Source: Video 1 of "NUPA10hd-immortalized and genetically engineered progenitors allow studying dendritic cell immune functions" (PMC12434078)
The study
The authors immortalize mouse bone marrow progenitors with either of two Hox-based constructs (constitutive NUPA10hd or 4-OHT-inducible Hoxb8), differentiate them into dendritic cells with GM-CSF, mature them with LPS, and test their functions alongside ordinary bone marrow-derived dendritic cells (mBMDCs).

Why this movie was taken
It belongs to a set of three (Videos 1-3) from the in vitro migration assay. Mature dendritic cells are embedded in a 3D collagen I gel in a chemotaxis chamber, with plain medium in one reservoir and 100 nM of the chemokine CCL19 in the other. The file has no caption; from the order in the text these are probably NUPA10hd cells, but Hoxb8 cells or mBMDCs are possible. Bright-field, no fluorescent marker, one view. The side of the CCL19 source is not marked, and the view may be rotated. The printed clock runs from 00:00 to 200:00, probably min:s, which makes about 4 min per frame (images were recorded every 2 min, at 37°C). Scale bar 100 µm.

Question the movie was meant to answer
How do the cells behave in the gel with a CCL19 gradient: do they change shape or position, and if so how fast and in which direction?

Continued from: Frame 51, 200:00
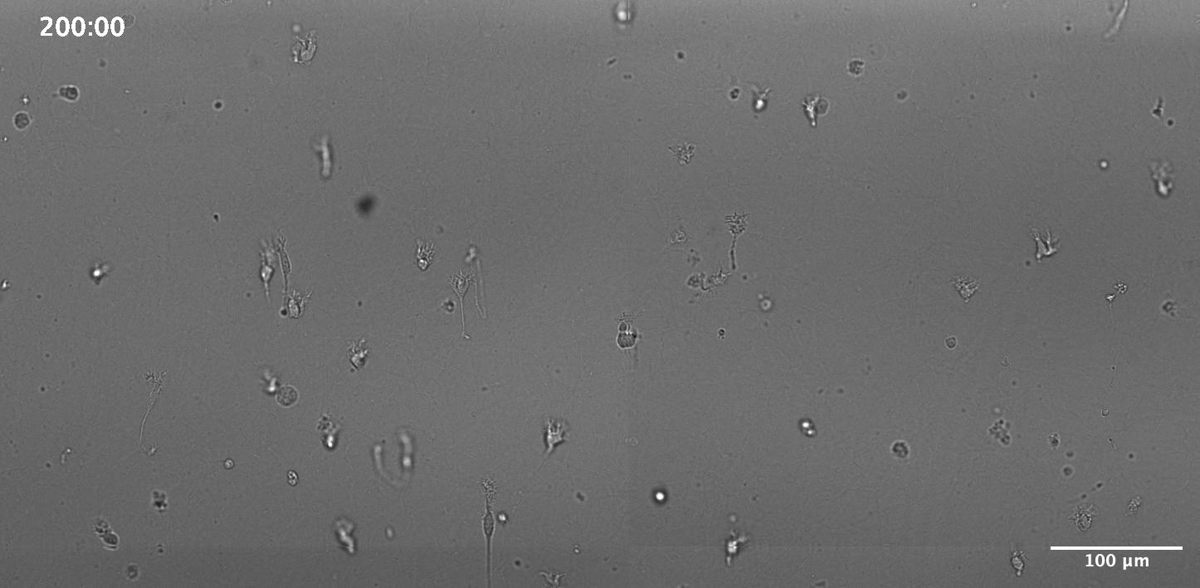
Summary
The mature dendritic cells behave as polarized amoeboid migrants: they crawl through collagen with a ruffled, branched front leading and a narrow tail behind. From other work, CCR7 senses CCL19 and biases actin growth at the front, while myosin II contraction draws in the rear; neither was imaged here. Many cells already faced the same long edge at 00:00, and by 12:00 most were moving that way. Of 128 moving cell tracks lasting at least 16 min, 93% ended within 45° of this heading, and new cells entered from the opposite edge until 200:00.

Movement was uneven. Fronts often advanced over fixed rears, drawing out tails that later collapsed, often within 4 min (20:00, 36:00, 172:00). Cells repeatedly forked, probably testing neighbouring pores. Some chose one front within 4-8 min (144:00), whereas the blurred V needed until about 72:00. Failure was also visible: one overstretched cell snapped by 108:00 and broke down, and a star-shaped part, perhaps a torn-off arm, stayed put from about 60:00 and later fell into blobs. Compact round cells stayed mostly in place, so the gel was not carrying the migrants along.

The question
The movie answers this partly. Most polarized cells change both shape and position: they alternate between compact, tailed and forked forms and move toward one long edge. The frames from 12:00 to 200:00 show this, with 36:00, 84:00 and 144:00 typical. If the clock is min:s, moving cells make a median net 2.3 µm/min (5th-95th percentile 0.9-3.9), with no decline across the movie; the faster compact cells reach 4-5.8, and one about 7 around 72:00. Anchored cells are slower. Persistent one-way movement is what chemotaxis to CCL19 predicts, but the source side is unmarked and no gradient-free control is shown. The paper's two companion movies also show a shared heading, so they do not fill that gap. The movie therefore cannot prove attraction, nor identify or compare cell types.

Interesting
First, one bead-tailed cell slid backward between about 76:00 and 100:00, its body moving some 65 µm toward its anchored tail, then rebuilt its front in the original heading by 112:00. The slide began as a follower crossed its front. I am confident of the reversal, less so of the cause. Laser-cutting the front with actin and myosin reporters, with and without CCL19, would test whether polarity memory or the outside cue restores direction.

Second, two cells may have been torn by their own pull. The far strand's rupture and the granular breakdown of its front by 124:00 are clear. The star is less certain: its arm once shared a base with the part that left, but a second cell is possible. In other work, local microtubule loss triggers RhoA-driven retraction of losing arms, and cells lacking this control entangle and fragment (PMC7265309). Labelled nuclei and microtubules would show whether the star lacked a nucleus and whether control failed.

Third, cells shed small pieces. At least five tail tips left a bead where nothing stood before, including those released by 116:00, 168:00, 172:00 and 176:00, and the beads stayed to the end. I am fairly confident they came from the cells. Migrasomes form on retraction fibres and can be left by migrating monocytes (PMC11473597), but these could equally be torn membrane; a tetraspanin label and tracking of later cells would test identity and function.

